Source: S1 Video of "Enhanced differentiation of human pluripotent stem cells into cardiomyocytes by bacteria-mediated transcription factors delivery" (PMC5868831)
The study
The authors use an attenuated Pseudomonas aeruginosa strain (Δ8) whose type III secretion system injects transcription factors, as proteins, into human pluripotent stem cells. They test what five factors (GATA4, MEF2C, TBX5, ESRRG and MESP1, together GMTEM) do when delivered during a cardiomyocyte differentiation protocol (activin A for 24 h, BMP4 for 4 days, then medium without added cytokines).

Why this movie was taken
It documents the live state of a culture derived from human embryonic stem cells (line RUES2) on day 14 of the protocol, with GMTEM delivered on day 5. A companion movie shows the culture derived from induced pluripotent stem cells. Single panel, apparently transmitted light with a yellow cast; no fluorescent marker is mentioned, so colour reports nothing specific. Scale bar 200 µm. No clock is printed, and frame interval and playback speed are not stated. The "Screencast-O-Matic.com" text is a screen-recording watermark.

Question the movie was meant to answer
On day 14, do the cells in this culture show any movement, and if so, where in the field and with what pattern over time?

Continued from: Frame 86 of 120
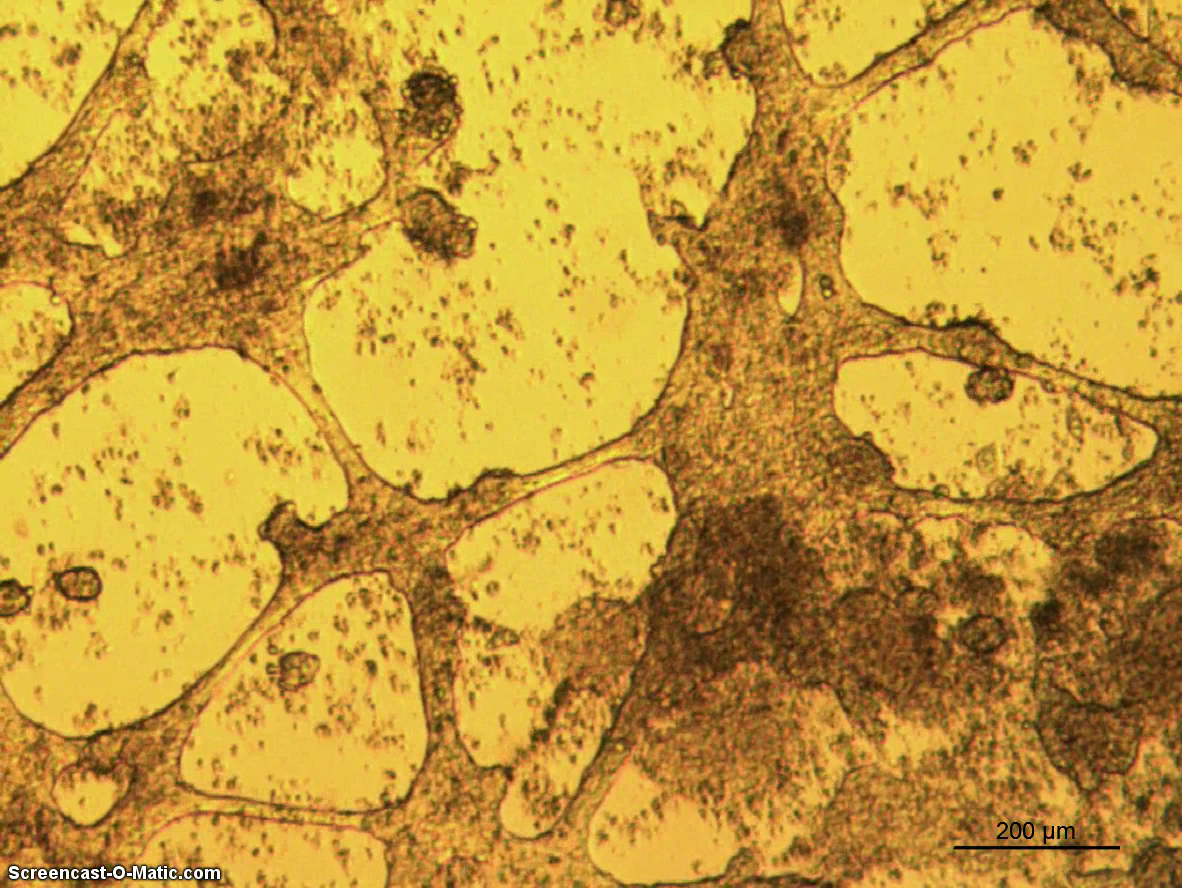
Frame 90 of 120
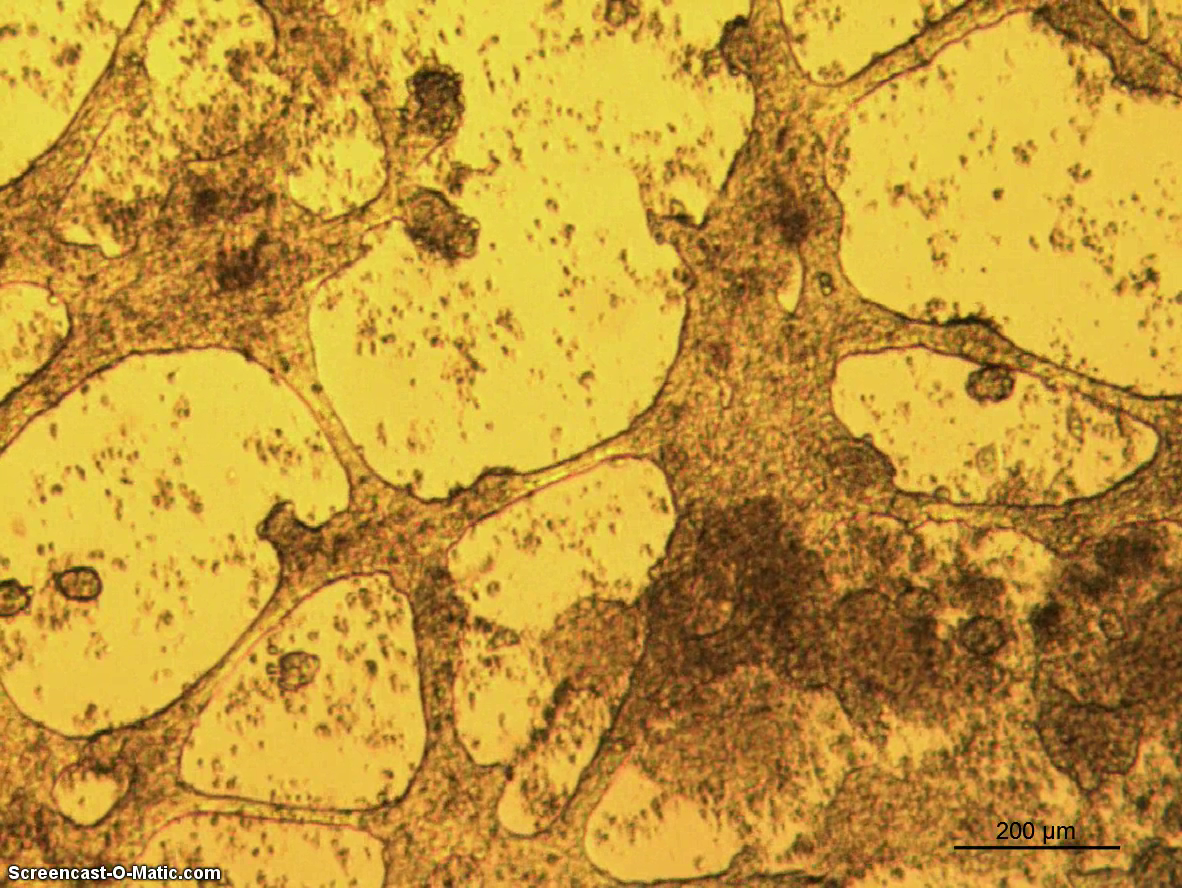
The tissue builds the first phase of its fourth beat by about frames 89–90. The cord left of the large central opening shifts inward by about another 5 µm with its attached clusters. The elongated opening widens as its upper margin moves outward by roughly 5 µm, spread over frames 87 to 90, and its lower margin moves the other way by a similar amount. The rounded cluster beneath the upper margin follows by about 1 µm; debris stays put. There is no clear recoil of the left cord yet.

The dense region has started to move, by about 2 µm, while the lower-left junction barely changes. Both lag the left cord at this stage of every beat so far.

Continued calcium entry could be keeping the early-moving cells shortened, although matrix tension could also hold the cords. A fixed order of recruitment points to a stable arrangement of contractile cells and attachments. The order alone does not show the path of excitation, because strong cells can stretch weaker neighbours even when all are excited together.

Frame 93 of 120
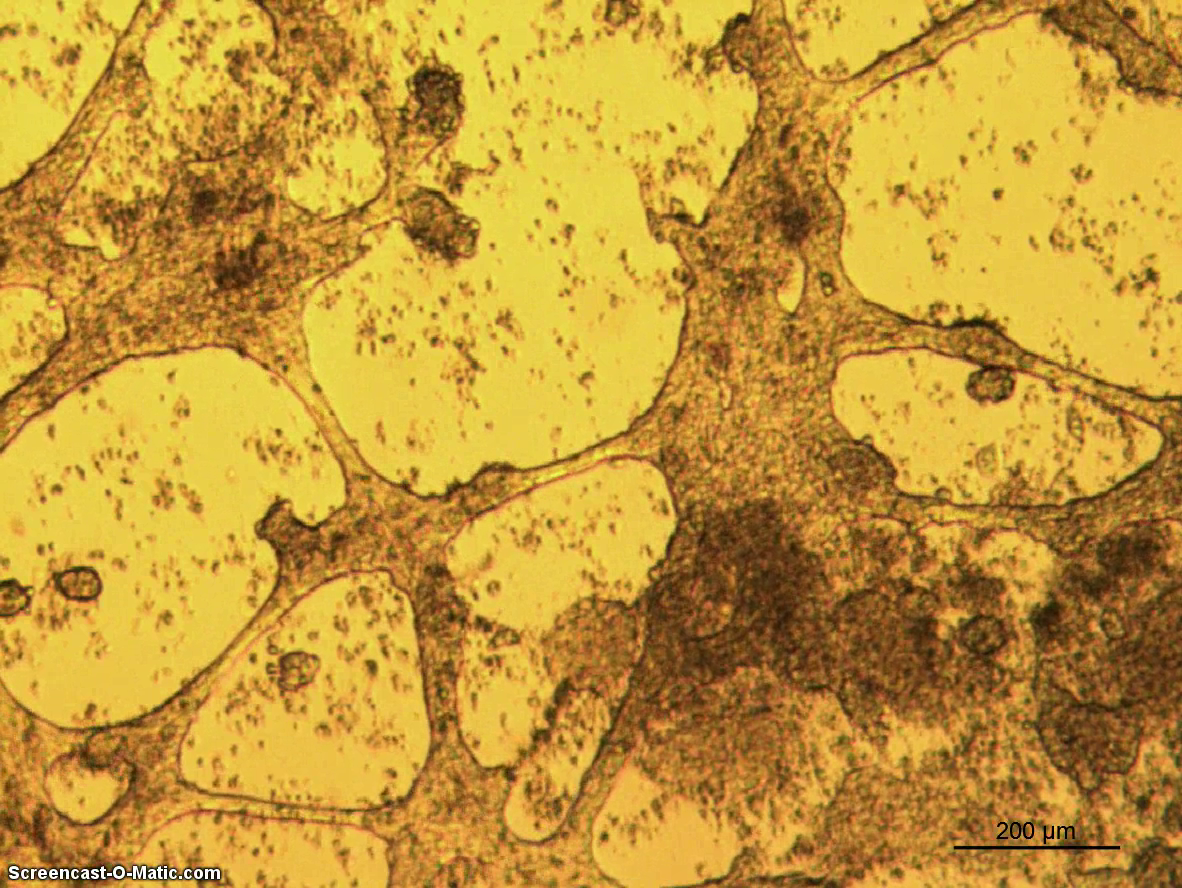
The fourth beat passes into its second phase. After a slight yield at frame 91, the cord left of the large central opening returns outward by about 5–8 µm and the elongated opening's tip extends again. Its upper margin is still mostly displaced.

Other regions are now pulled farther from rest. The dense region moves to about 5 µm, compacting against its nearly still lower part. The upper right border rises by about 3 µm, the floor of the large lower-left opening rises by roughly 7–8 µm, the small rounded opening widens outward, and the lower end of the triangle's right border moves away by about 5 µm. Loose clusters stay put.

The same hand-over has occurred in every beat. Because the lower left and dense region barely moved during the first phase, simple recoil does not easily explain their large shift now. Delayed local contraction after slow conduction is possible. Alternatively, cells there were pulling against the rest in balance and shortened once the opposing force fell.

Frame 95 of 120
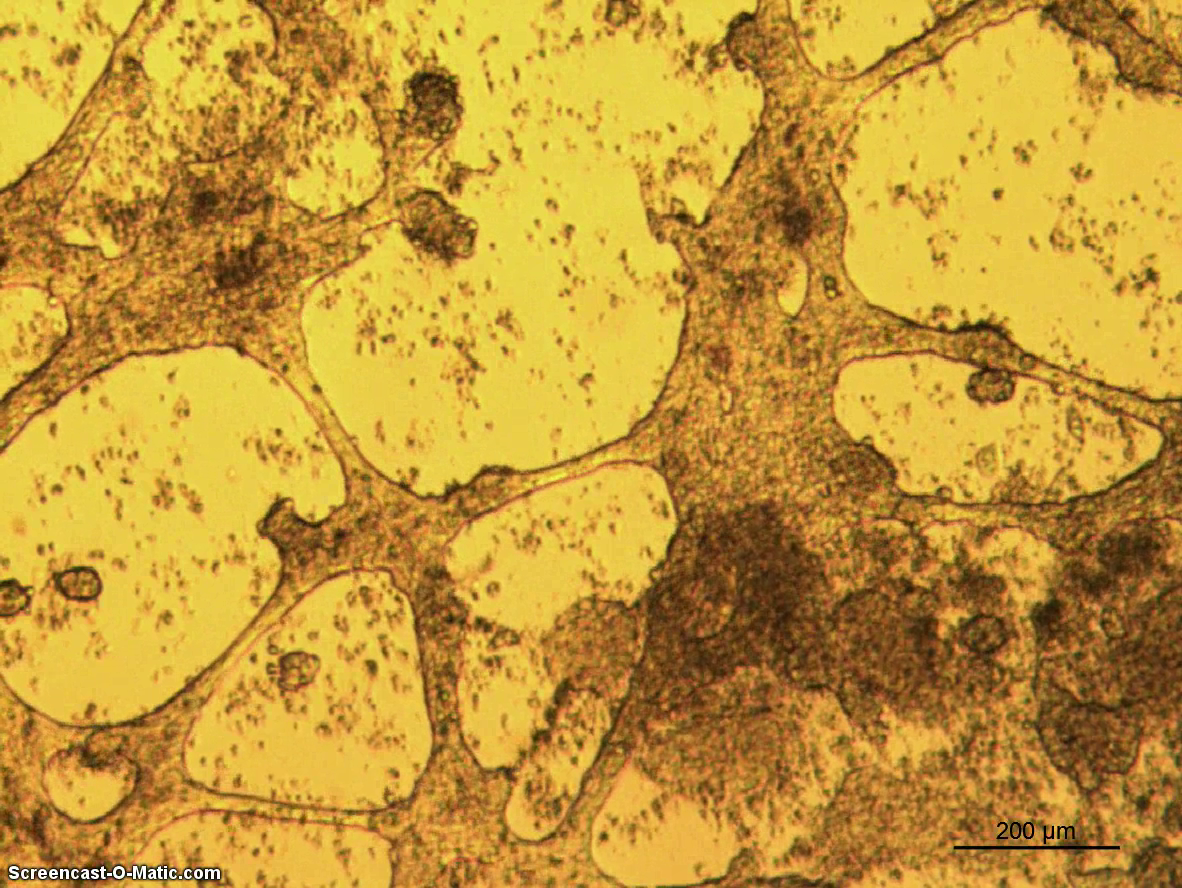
The fourth beat reaches its peak around frames 94–95. The junction above the upper right border swings away from the large central opening by about 7 µm, mostly by frame 94. The narrow slit near it widens, and the cord above the elongated opening drops by about 4–5 µm while the rounded cluster beneath it follows by about 2 µm.

The lower left is also at its farthest: the floor of its large opening is about 10–11 µm above rest, and the triangle's left corner and right border have shifted rightward by several micrometres. The dense region reaches about 6 µm, and the column above it is again stretched by about 3%. Debris stays put.

This repeats the peak of each earlier beat, so the network deforms along a fairly fixed path. Much of the triangle and the upper-right junction shift the same way, which could mean a late pull from tissue to their right or loss of an opposing pull from the left. A return to the earlier resting shape should follow if this is the second half of a single beat.

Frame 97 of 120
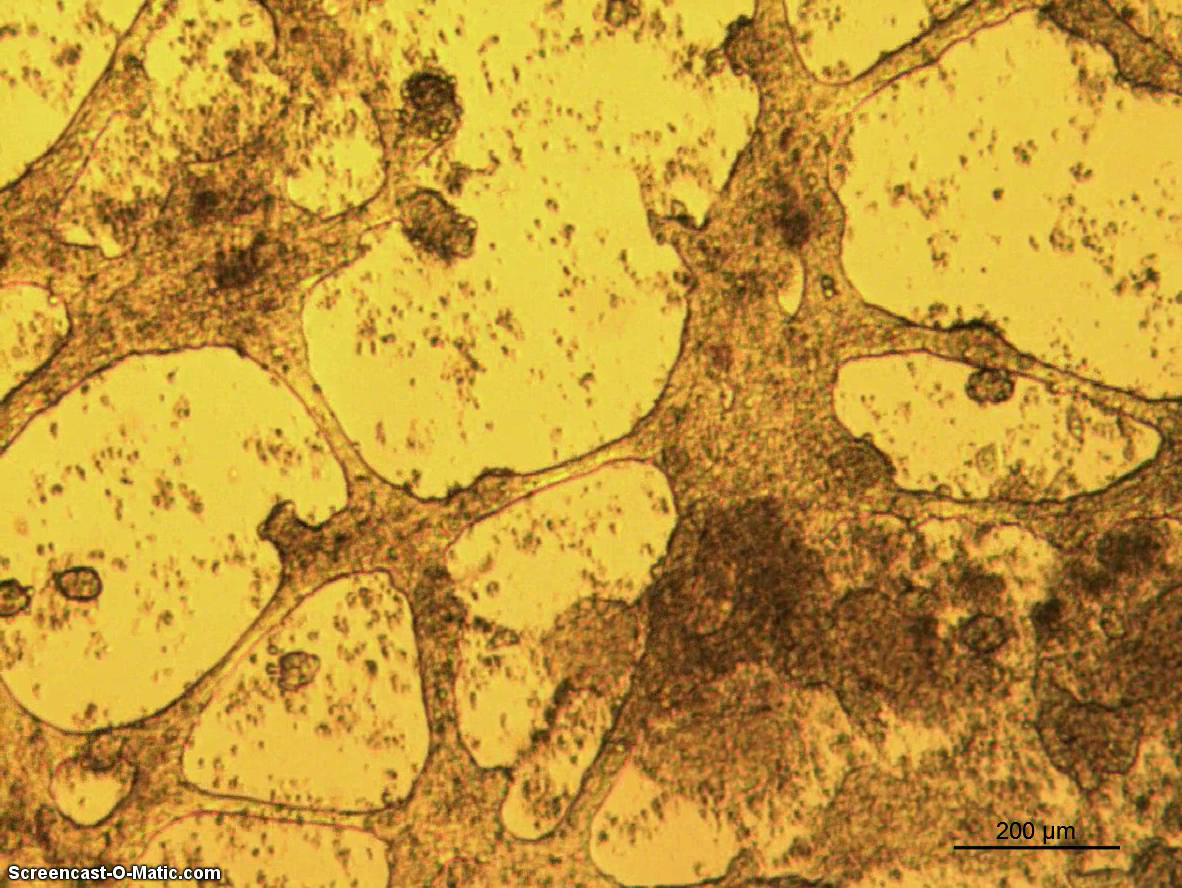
The fourth beat now releases across the network. The junction right of the large central opening swings back toward it by about 6 µm, and its slit narrows. At the lower left, the floor of its large opening drops by roughly 8 µm, while the outer edge of the small rounded opening moves in by about 7–10 µm. The triangle's right border swings back by about 4 µm, and the dense region gives back nearly all of its displacement. The left border of the large central opening moves little, having returned earlier, and debris stays put.

At this scale viscous drag normally prevents a spring-like overshoot, so the second phase is unlikely to be passive rebound of the first. More probably, late-shortening cells pulled transiently and are now relaxing as their calcium is cleared.

The return begins about nine to ten frames after the onset, as in each earlier beat. That fixed delay argues for two linked phases within one beat and against separate local contractions.

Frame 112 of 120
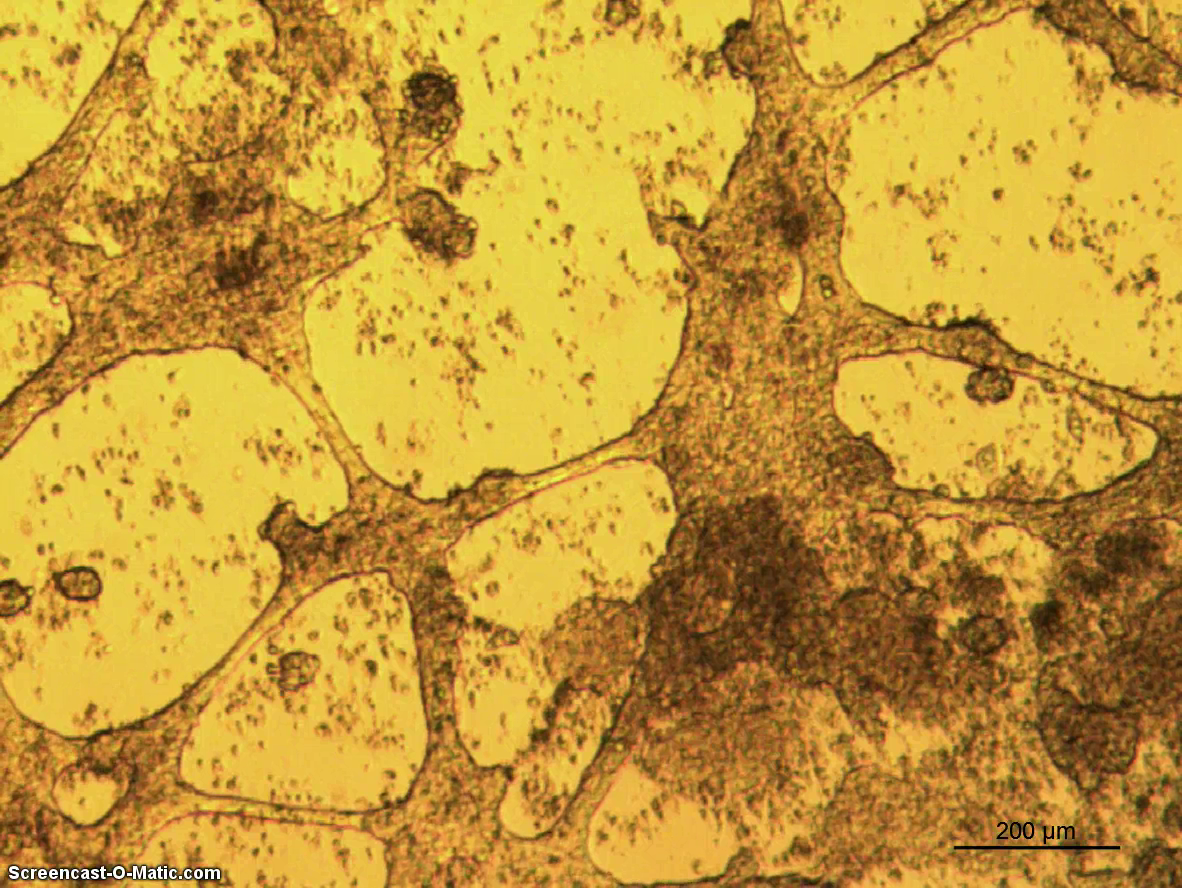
The tissue settles at rest by about frame 102, stays still for several frames, then begins its fifth beat around frames 110–111. The last lower-left recoil is small, about 2–3 µm at the floor of the large opening. By frame 112 the elongated opening's tip has pulled in by about 2–3 µm and the cord left of the large central opening has moved inward by about 2 µm, while the dense region, the lower left and debris remain near rest.

The resting shape again matches the earlier ones, so each cycle consists of an early phase led by the field's upper corners, the elongated opening and the left cord, a later phase in the dense region, upper right and lower left, then full relaxation. Unequal strength and attachment of jointly excited cells could produce the order, as in cardiomyocyte sheets on rigid surfaces (PMC9299844); slow conduction could too.

Gaps between onsets are now about 24, 26, 25 and 26 frames. One dominant pacemaker, possibly driven by HCN current and calcium cycling, could produce this steady rhythm. This beat is only starting.

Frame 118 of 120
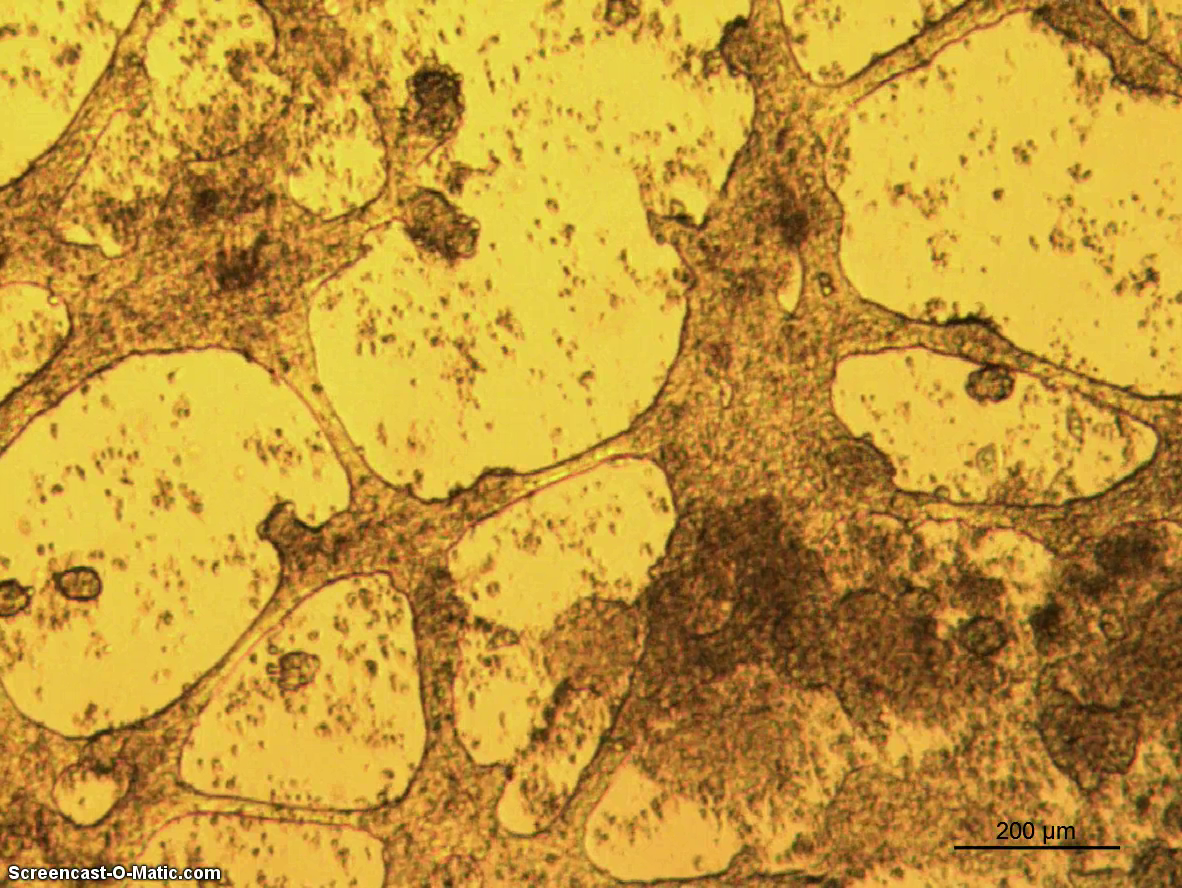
The tissue builds the first phase of its fifth beat, and the recording stops before the beat can finish. By frame 116 the cord left of the large central opening has moved inward by about 5 µm more, carrying its attached clusters. The elongated opening widens as its upper margin rises and its lower margin drops by roughly 4–5 µm each; the rounded cluster follows the upper margin by about 1–2 µm. Debris stays put. The dense region has just begun to move.

The tissue is still moving up to frame 116, and frames 117 and 118 repeat that image, so the apparent hold is in the recording and says nothing about how long the cells stay shortened.

Repeated recruitment of the same cords suggests that the same coupled population is activated each time, as cardiomyocyte excitation–contraction coupling would produce. The lower-left junction is still near rest, matching this stage in earlier beats; its later pull is not recorded here. The movie establishes repeated, regionally patterned contraction, but without a marker or calcium signal, cardiomyocyte identity and pacemaker position remain inferred.

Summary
This day-14 culture behaves as a mechanically connected, excitable tissue: cords and sheets around open spaces repeatedly deform and return to the same resting shape, while loose cells in the openings stay put. Five beats begin near frames 10, 34–35, 60–61, 85–86 and 111. Each completed beat lasts about 13 frames, followed by about 12 frames of quiet, and has two linked phases. First the field's upper corners, the tissue around the elongated opening and the cord left of the large central opening move by about 3–8 µm. Then the left cord swings back while the dense region, the upper right junction and the lower left reach their greatest displacement, about 6–11 µm, at frames 17, 43, 68 and 94. Everything then relaxes to within about 1 µm of rest. The fifth beat is cut off in its first phase: the last frames repeat frame 116. Calcium-triggered sarcomere shortening, spread by gap junctions and opposed by elastic cords and matrix, probably drives the cycle, but the movie shows only motion.

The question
Yes, the cells move, and they do so rhythmically. Movement involves most of the connected tissue, including the dense region, whose upper part shifts by about 7 µm; its lower part moves little. Onsets are about 24, 26, 25 and 26 frames apart, so the rhythm is regular within the limits of a screen recording that repeats and skips frames. Without a frame interval there is no beat rate. Active and passively pulled cells cannot be separated, cardiomyocyte identity is inferred, and without an untreated culture the movie cannot credit GMTEM.

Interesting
1. Each of the four completed beats passes from an early to a late group of regions. Late activation through slowly conducting cells could explain this. So could a tug-of-war among cells excited together: cardiomyocyte sheets on rigid surfaces show several phases of motion within a beat despite matching action potentials (PMC9299844). I am confident of the order, not the cause. Voltage or calcium imaging with motion tracking, and the same tissue on a soft gel, would separate them.

2. The gaps vary by only about 4%. In beating clusters from human embryonic stem cells, the variation between beats averaged about 2%, and ivabradine slowed beating and made it more variable (PMC6773847). One dominant pacemaker is plausible here, but frame timing could account for all the variation seen. Original timestamped recordings, with HCN block by ivabradine, would test this.

3. At each peak the dense region compacts by about 2% while the column above it stretches by about 3%. The dense mass may be a strong contractor stretching a weaker column, or may be pushed by its neighbours. I am confident of the movement, not of who generates force. Troponin T and connexin 43 staining of the same field, with traction measurements, would help.

